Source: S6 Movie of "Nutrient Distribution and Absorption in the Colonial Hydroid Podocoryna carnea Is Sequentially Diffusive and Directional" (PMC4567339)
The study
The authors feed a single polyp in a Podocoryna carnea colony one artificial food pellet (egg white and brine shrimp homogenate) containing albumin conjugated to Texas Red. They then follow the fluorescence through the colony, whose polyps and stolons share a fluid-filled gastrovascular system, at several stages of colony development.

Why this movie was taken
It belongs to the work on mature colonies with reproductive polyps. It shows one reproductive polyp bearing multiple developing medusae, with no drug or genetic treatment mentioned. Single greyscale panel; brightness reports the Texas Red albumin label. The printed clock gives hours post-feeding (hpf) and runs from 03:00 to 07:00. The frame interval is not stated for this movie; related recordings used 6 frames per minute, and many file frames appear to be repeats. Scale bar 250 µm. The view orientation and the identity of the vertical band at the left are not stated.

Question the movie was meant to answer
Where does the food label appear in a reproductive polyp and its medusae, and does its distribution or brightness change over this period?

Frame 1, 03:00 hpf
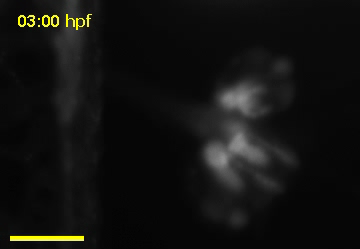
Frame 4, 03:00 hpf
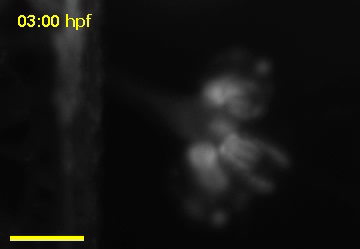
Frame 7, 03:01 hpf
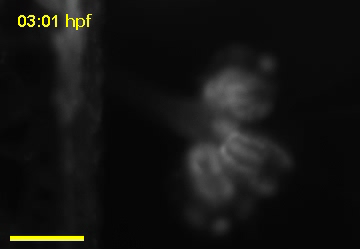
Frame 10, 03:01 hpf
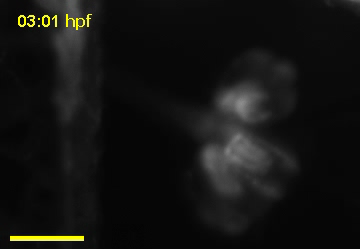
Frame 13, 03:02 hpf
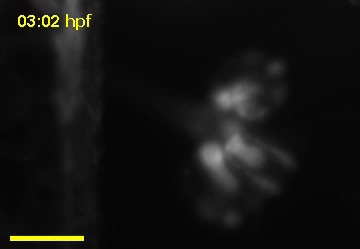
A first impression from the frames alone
Buds fill mainly as the column re-lengthens, suggesting a two-stroke pump. Earlier notes report a steady cycle of about 1.9 minutes, and the kymograph shows repeated striping across four hours. In several cycles the column is short and broad while buds are closed, then buds open as it lengthens (06:22 and 07:00 notes). Simple squeezing by longitudinal shortening should open buds during shortening. Inference: shortening may draw fluid into a wide column, and circular muscle then narrows and lengthens the column and pushes that fluid into the buds. Early notes read shortening itself as the driver, so the phase is unsettled.

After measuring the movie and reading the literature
Jellyfish buds swell as their stalk re-lengthens
In the one hydroid reproductive polyp filmed, the jellyfish buds began swelling near the moment the stalk was shortest, and by outline most of the swelling fell in the lengthening phase in 103 of 130 two-minute cycles, but the result weakens with stricter brightness cut-offs and the cause of the filling was not tested.

What drives the fluid cannot be tested here: there is no particle tracking, no muscle signal, no detached bud, and only one polyp at one image per 30 s. What can be tested is the order of movements.

The stalk and its jellyfish buds share a rhythm of about 1.9 min throughout four hours, and no sampled image is repeated. Length and bud area are phase-locked beyond phase-randomised surrogates, and the stalk is widest near its shortest. By bud outline (threshold 12) and the least biased length measure, more than half of the swelling fell during lengthening in 103 of 130 cycles, against 36-65% expected from time-shifted data. Bud area leads length by about 17 s.

Several measurements go against a strong version. Stricter thresholds bring the count to 70 and 59 of 127, no better than chance. The proximal-edge length, which swelling biases against the claim, gives 84 of 130. In unfiltered data the largest 30 s swelling coincided with lengthening in 78 of 125 cycles. In 114 of 130 cycles the stalk reached its minimum length after swelling had begun (all). Single frames agree: in 310 and 322 buds are opening while the stalk is still short. "Mainly while re-lengthening" is therefore supported for bud outlines and not for bright tissue. I also withdraw my earlier wording that buds are already collapsed through shortening: in 104 of 130 cycles most of the emptying happened during it, although 1201 to 1204 shows a stalk shortening with buds collapsed.

The best account is a shared pressure and volume cycle. Buds empty as the stalk shortens, then both expand, with buds slightly ahead. The same species' muscle anatomy paper proposed that stolons return fluid while polyp longitudinal muscle relaxes, and the source paper showed that medusa canals collapse when relaxed. The two-stroke pump remains possible: a cleaned stalk-volume proxy peaks about 100 degrees before bud area, so the stalk may be giving up fluid during about half of filling. But that proxy is loose, disagrees in the first third for one width measure, and cannot show flow.

An aliased faster rhythm would reverse the order. The paper's roughly 90 s polyp period and S4 Fig make this unlikely, not impossible.

The source figures of reproductive polyps show brightness and label position, not this timing. New here is only the timing in one bud-bearing polyp; the parent phenomenon is known, and the 1999 one-polyp study was not read.

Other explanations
1. Two-stroke stalk pump (first reader: circular narrowing pushes stalk fluid into buds).
FOR: after removing 13-14 bad width fits, the stalk-volume proxy peaks about 100 deg before bud area (PLV 0.52-0.60), so stalk volume falls during roughly half of filling.
AGAINST: width in antiphase to length is also what a nearly constant-volume stalk shows. In the first third the fixed-position width gives 21 deg at PLV 0.30, close to in phase. Swelling usually starts before lengthening. No flow was seen. About 0.25.

2. Shortening squeezes fluid into buds.
FOR: length minimum falls inside the bud rise in 114 of 130 cycles, so late shortening overlaps early filling; at threshold 40 only 59 of 127 cycles have most filling in lengthening.
AGAINST: most bud emptying occurs during shortening, 104 of 130 cycles. About 0.12.

3. Buds pulsate with their own muscle and the stalk follows.
FOR: bud area leads length.
Not tested: no detached or isolated bud. About 0.12.

4. Focus, brightness or aliasing artefact.
Brightness shifts the lag (43-88 deg), but open and collapsed shapes are visible in single frames. If native sampling were 30 s, a 41 s rhythm would alias to 113 s with reversed order; the paper's stated ca. 90 s polyp period and the S4 Fig trace make this unlikely but do not exclude it. About 0.06.

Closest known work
Nearest opened: PMC3743812, same species. It proposes that longitudinal contraction pumps fluid out of polyps, stolon axial muscle returns it, and polyp longitudinal muscle relaxes to accept it. Same two-phase logic, stated for polyps and stolons. What is left as new: the measured timing of bud swelling against stalk length in one medusa-bearing polyp.

PMC4659590 (passages opened): blebbistatin stops stolon lumen oscillation and tip pulsation but not KCl-evoked polyp longitudinal contraction. No bud timing in the passages read.

PMC4582120 (passages opened): proposes a valve at the polyp-stolon junction. No bud filling in the passages read.

Dudgeon et al. 1999 (one-polyp circulation) is cited in checks, did not turn up in the searches and was not read; it may contain length-volume phases for a feeding polyp.

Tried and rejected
My earlier statement that buds are collapsed through most of the shortening, and empty before it: withdrawn, because 71% (median) of the area fall occurs during shortening. It holds only for some frame sequences such as 1201-1204.

First stalk-volume proxy: contaminated by outliers. Cleaned in a check, but still only a width-length proxy. A fluid budget was not attempted because bell water and gut fluid cannot be separated.

Left band brightness: periodic, but glare and unknown identity make it unusable.

Upper versus lower bud timing: 48 deg apart in area, but fixed windows mix motion with swelling; a different statistic (correlation of the same windows' areas) gave 90 deg.

Full-rate S6: could not be re-opened.

